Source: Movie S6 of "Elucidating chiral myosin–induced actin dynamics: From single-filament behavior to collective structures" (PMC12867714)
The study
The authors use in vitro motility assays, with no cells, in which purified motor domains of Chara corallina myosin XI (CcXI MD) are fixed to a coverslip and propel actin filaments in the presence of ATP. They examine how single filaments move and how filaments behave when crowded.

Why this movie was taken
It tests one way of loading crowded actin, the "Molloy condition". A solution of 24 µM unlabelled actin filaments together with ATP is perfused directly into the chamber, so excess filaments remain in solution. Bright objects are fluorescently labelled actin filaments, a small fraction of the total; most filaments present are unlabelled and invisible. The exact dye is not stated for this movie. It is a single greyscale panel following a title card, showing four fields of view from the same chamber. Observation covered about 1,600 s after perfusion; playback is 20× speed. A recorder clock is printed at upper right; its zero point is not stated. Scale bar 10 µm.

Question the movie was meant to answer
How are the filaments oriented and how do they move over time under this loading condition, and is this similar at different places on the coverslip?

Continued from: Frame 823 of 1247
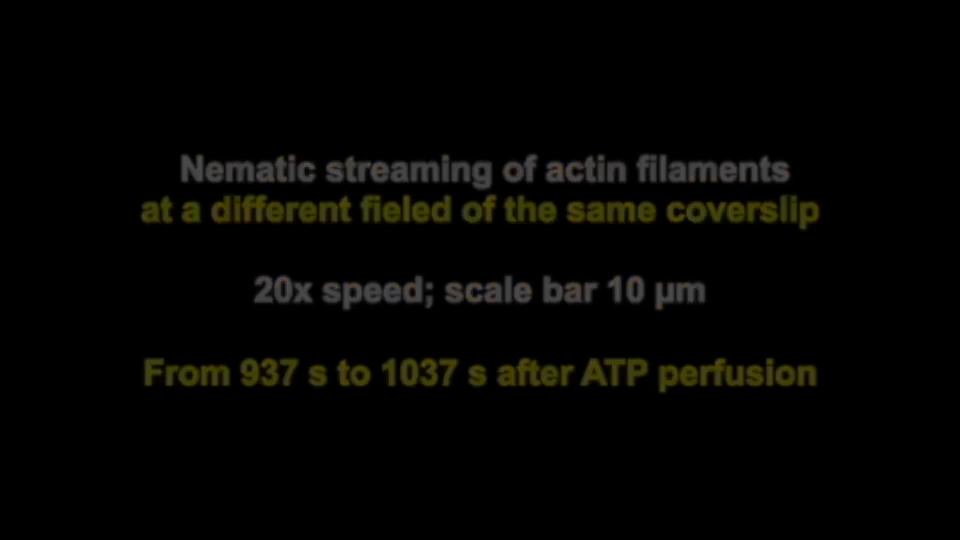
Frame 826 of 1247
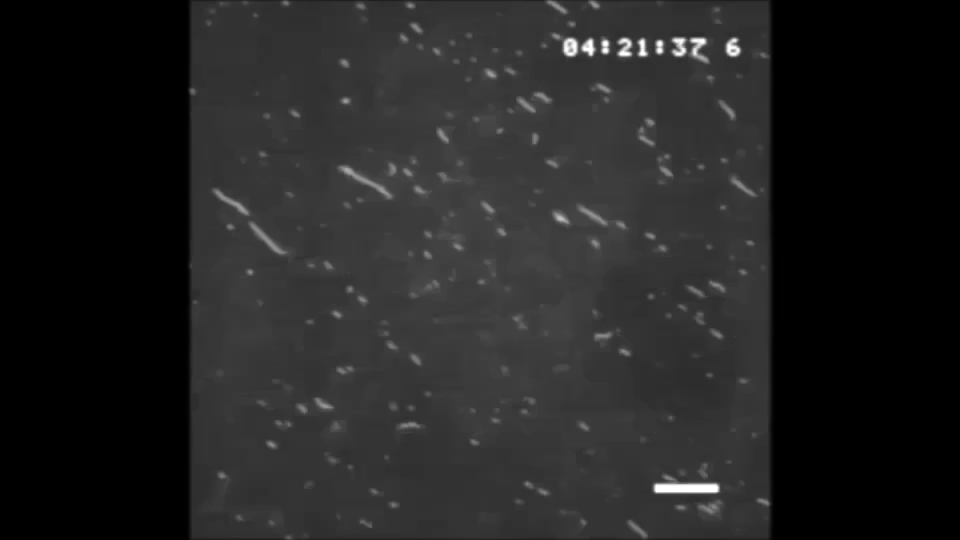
At about 937 s, in a third field, the actin is still crowded into a common alignment: most labelled filaments long enough to show a direction lie near one diagonal axis across about 90 µm. Order has therefore not collapsed by this time. The slope looks steeper than the gentle tilt of the second field, which would fit a locally chosen or slowly turning axis better than one fixed everywhere by perfusion flow.

Most tracers are now only about 1–3 µm, many little more than dots, with a few of 6–9 µm remaining. That leans back toward fragmentation, although different tracer sampling or annealing to unlabelled actin could also explain it. Two filaments lie almost end to end, perhaps pieces of one broken filament or neighbours sharing a path. A few short ones lie off-axis, so confinement is incomplete. Sliding by CcXI motor domains, and its direction, cannot be judged from this first view.

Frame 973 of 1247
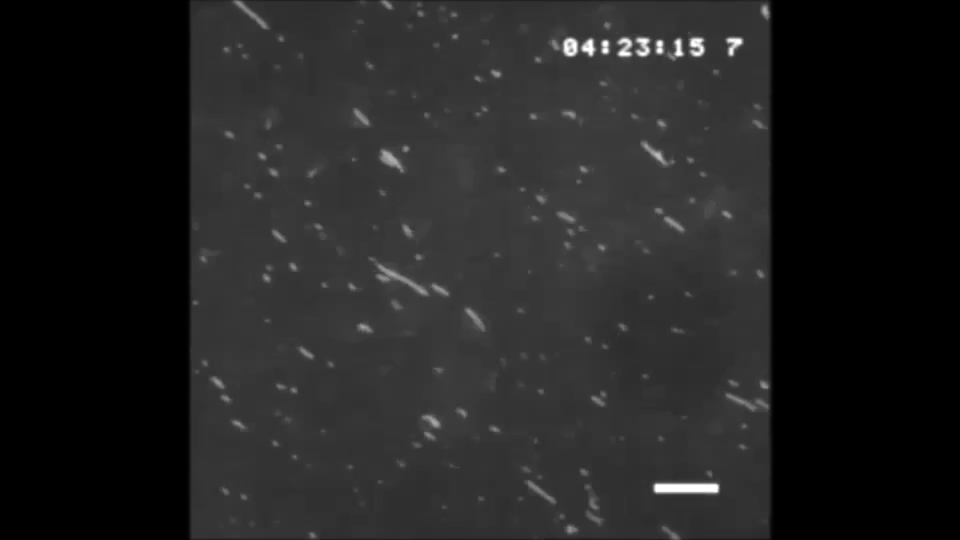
The motors still have usable ATP more than 15 minutes after perfusion, and the actin streams both ways along the same diagonal for 98 s. Filaments glide at about 1.6 µm/s, almost evenly divided between the two directions and thoroughly mixed, so polarity sorting has not taken hold. The two filaments that opened the view almost end to end slide over one another and part in opposite directions: they were separate filaments of opposite polarity, not pieces of a broken one. The crowd therefore lets filaments pass or overlap without leaving their axis. A small dim spot keeps its place throughout, perhaps a stuck fragment, but very few objects are pinned.

At about 950 s the source of the hooks becomes clear. A blurred filament hanging above the surface is caught, its sharp end runs down the axis, and over about 6–8 s the hook is drawn straight, leaving a filament of about 11–12 µm. Others do not settle so easily: one folds and curls into a ring within a few micrometres, then becomes a blurred arc, probably lifting off. Both events support exchange with the solution.

Filaments of about 10–14 µm appear among the short ones, so the opening view's short tracers were poor evidence for progressive fragmentation.

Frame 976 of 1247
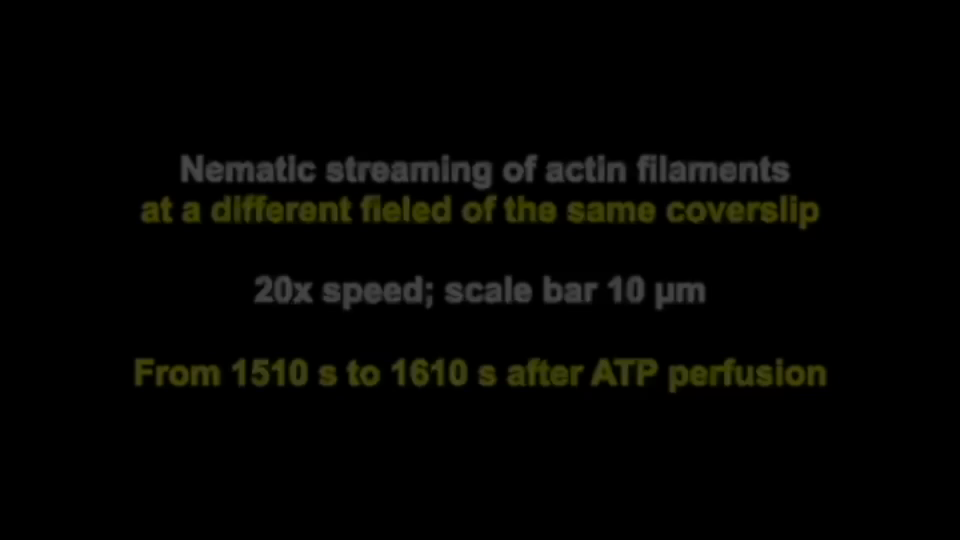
The actin–myosin system is out of view again. The new card places the fourth field at 1,510–1,610 s, 473 s after the third recording ended and the longest gap so far, making it the hardest test of fuel supply and motor survival.

The fields' differing axes raise another question. If they coexist on the coverslip, alignment must turn somewhere between them, either by gradual bending of the filament crowd or at defects where neighbouring directions clash. Each view has been nearly uniform across about 90 µm, so such turns are probably spread over longer distances or lie outside the views. In other motor-driven filament layers, defects can move and reorient the regions they cross, so the axis at one place could also change with time. A fourth axis would fit either possibility, because no field is revisited. Alignment with continued replacement of filaments would still show that the ordered, active state lasts beyond 25 minutes.

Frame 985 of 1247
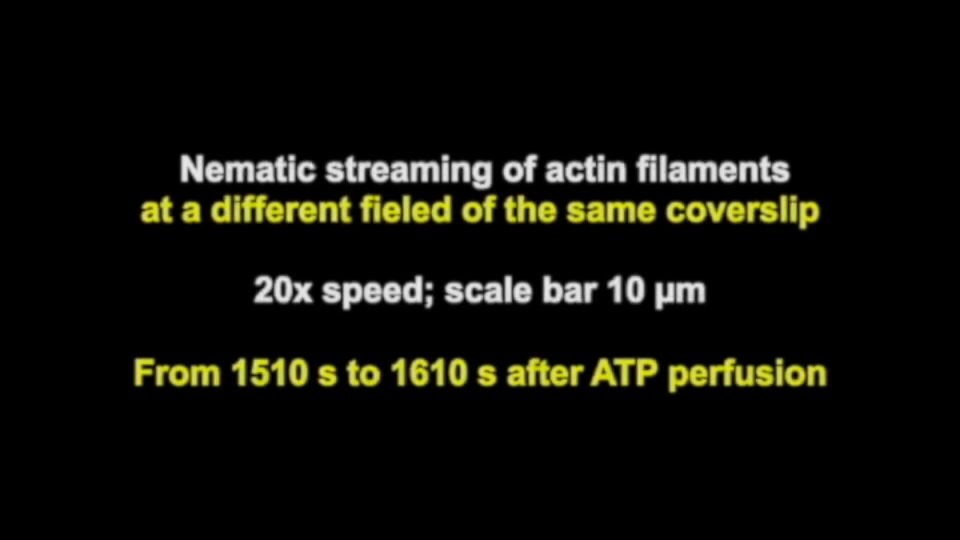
The actin–myosin system is still hidden: the card has only brightened, so the fourth field's filament order and sliding cannot yet be judged.

A useful benchmark for that field is how far filaments would move if the CcXI motor domains had stopped. A free 5 µm actin filament in water-like buffer should diffuse along its own length by roughly 5 µm in 16 s, and less if neighbours or stalled motors hold it. A filament driven steadily at the 1.6 µm/s of the third field would cover about 25 µm in the same time. The manner of movement differs as well: diffusion would make each filament jitter back and forth about its starting place, whereas powered sliding should carry it one way through successive images at a nearly constant rate. Following individual filaments at 1,510–1,610 s should therefore separate the two clearly, and would also distinguish gliding from filaments that simply leave the surface or arrive from solution.

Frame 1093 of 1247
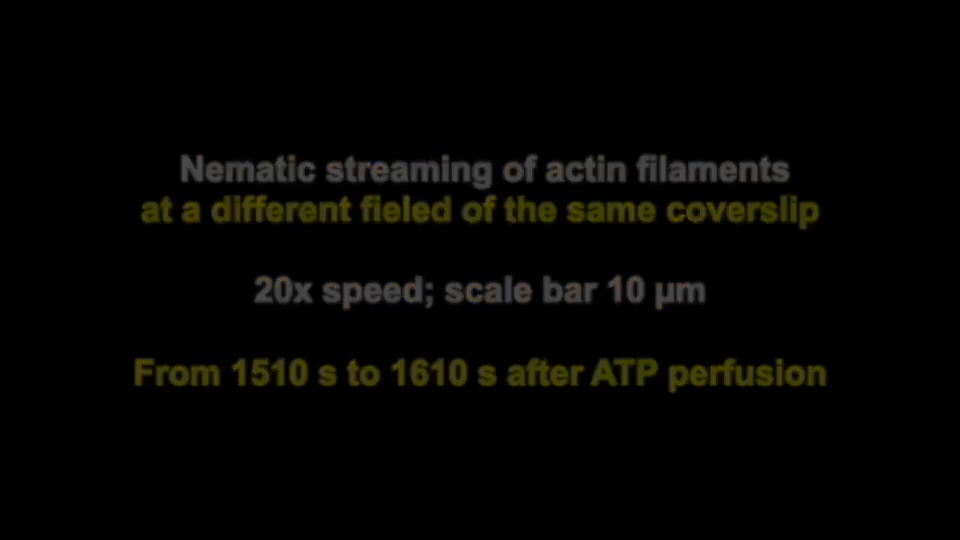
The actin–myosin system stays out of view while the card holds and then fades, so nothing new is known about the fourth field.

If streaming has failed by 1,510 s, the way it failed should be readable. Without ATP, myosin heads lock onto actin in rigor, so fuel exhaustion should leave labelled filaments sharp, aligned and almost motionless, unlike the sliding back and forth by diffusion that my last note used as a benchmark. If the CcXI motor domains had instead lost their grip through ageing or detachment from the glass, filaments should wander, blur as they leave the surface, and perhaps lose their common axis. Partial failure would probably appear as a mixture, with some filaments pinned or buckled among others still moving. Aligned tracers that keep being replaced, with few pinned, would argue against both failures.

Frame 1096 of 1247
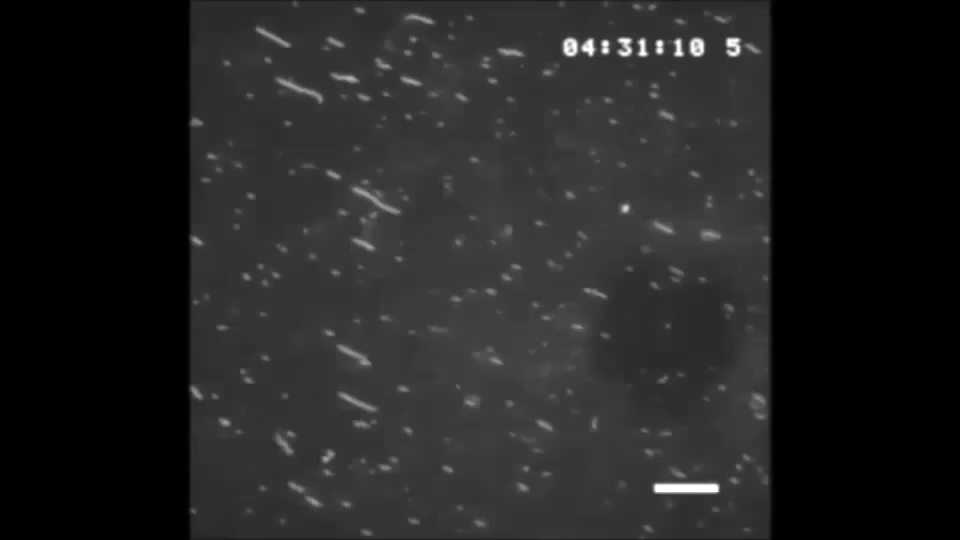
At about 1,510 s, in a fourth field, the actin crowd still shares an axis: most labelled filaments long enough to show a direction lie within a few tens of degrees of one moderate slope. Alignment therefore survives, or has been renewed, beyond 25 minutes, which argues against a wholesale loss of grip by the CcXI motor domains. It does not rule out fuel exhaustion, because filaments locked in rigor would also look sharp and aligned; the following views must show whether tracers still glide.

Most tracers are only about 1–2 µm and the longest about 8 µm, but the third field showed how poorly one view represents filament length.

A rounded darker patch about 20 µm wide has a few short filaments within it. The same patch sits in the same part of the view in the earlier fields, although each shows a different piece of coverslip, so it belongs to the optics and says nothing about motor coating or actin density.

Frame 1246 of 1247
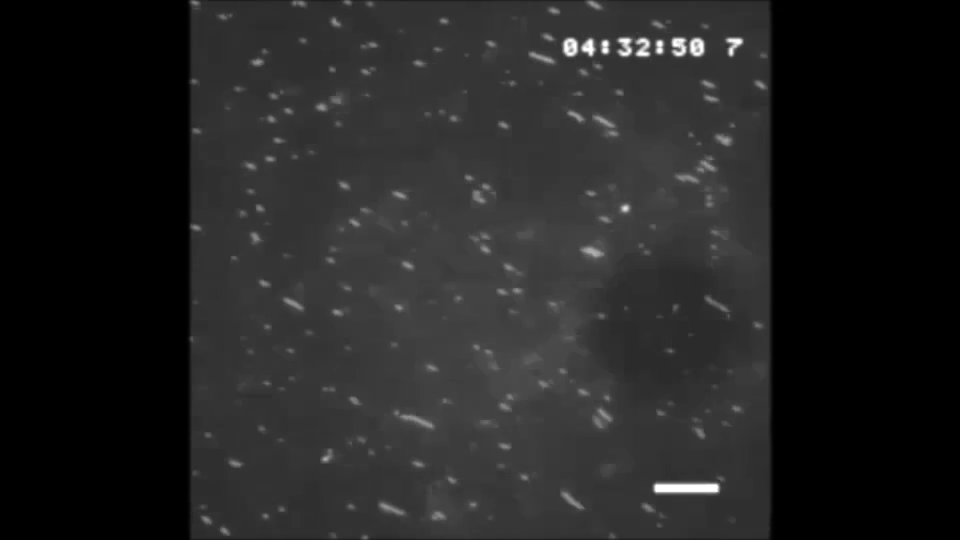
The CcXI motor domains are still working about 27 minutes after perfusion: the aligned actin streams both ways along a moderate slope at about 1.9 µm/s, the fastest of the four fields. Filaments advance steadily image after image, one of about 9 µm covering some 26 µm in 16 s, far beyond diffusion, so neither rigor nor loss of grip has set in. Traffic is now uneven, about 70% one way and 30% the other, yet both groups run at nearly the same speed and intermingle. The order is still nematic, with a polar bias that could reflect this place or a slow shift in time. A bright speck and several small objects stay put, so few tracers are pinned.

Two events show how filaments change places and direction. Soon after the start a compact, blurred filament settles onto the surface and advances briefly; its leading end then loops back, partly out of focus, and within about 10 s the whole filament is running the opposite way along the axis. Shortly afterwards the 9 µm filament folds at its leading tip, shortens, and gives way to a drifting blur, probably detaching. Turning back thus happens, but uncommonly: most filaments keep their direction.

Filaments longer than 8 µm become scarce, as in the first field but not in the second or third, so steady fragmentation is not established.

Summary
Surface-bound CcXI motor domains use ATP to slide actin in both directions along a shared axis, while filaments land from solution and some lift off again. Sparse labelled filaments report on the mostly invisible crowd. By 93 s after perfusion, when recording begins, the filaments already shared an axis, so the movie does not show how order arose. The second (480–580 s), third (937–1,037 s) and fourth (1,510–1,610 s) fields were aligned too, each across about 90 µm.

Individual filaments can be followed through successive 2 s images. They glide at about 1.4, 1.5, 1.6 and 1.9 µm/s in the four fields, opposing filaments moving equally fast and mixed together, while a few fixed specks rule out drift. Views 15–18 s apart look different mainly because filaments have moved 20–30 µm. Hooked filaments are often arrivals being drawn straight along the axis, so the order belongs to the crowd rather than to particular filaments. ATP remained usable for about 27 minutes.

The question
Orientation is clear: most filaments long enough to judge lie near one axis in every field (frames 304, 559, 826, 1096), and the axis holds to each window's end (436, 703, 973, 1246). Movement is clear too: travel runs both ways along that axis, in proportions of roughly 40:60, 54:46, 52:48 and 31:69. The actin therefore streams nematically in all four places, supporting the authors' title. Behaviour is similar but not identical: the axis is shallowest in the second field and steepest in the third, speed rises slightly from field to field, and the fourth carries a directional bias. Place and time change together, so neither can be credited with those differences.

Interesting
1. All four axes lean the same way, within about 25°. Unrelated domains would seldom agree so well. Perfusion flow may have set a bias that streaming preserved, or the fields may be neighbours. Low to moderate confidence. Test: rotate the perfusion direction and map axes across the coverslip.

2. Two-way traffic lasts here, whereas the Bausch-condition recording at the same initial actin concentration (Movie S5) is labelled polar streaming by about 1,010 s and ring formation by about 1,990 s. Filaments landing from solution may keep both polarities mixed. Two-way traffic is certain; its cause is a low-confidence guess, and observation here stops before 1,990 s. Test: wash out free actin partway through and follow the direction balance and any rings.

3. Isolated filaments on the same motor domain move at roughly 3–3.5 µm/s along clockwise curves (Movie S1), but crowded ones run slower and nearly straight. Neighbours probably confine their natural turning and add drag. Moderate confidence in confinement, low in the cause of slowing, since conditions differ. Test: vary actin density with ATP and temperature held fixed.

4. One filament in the fourth field reversed direction by looping its leading end back, and another folded and apparently detached. High confidence in the reversal, moderate in the detachment; how common either is remains unknown. Test: image faster, with one filament end marked and the focus held at the surface.

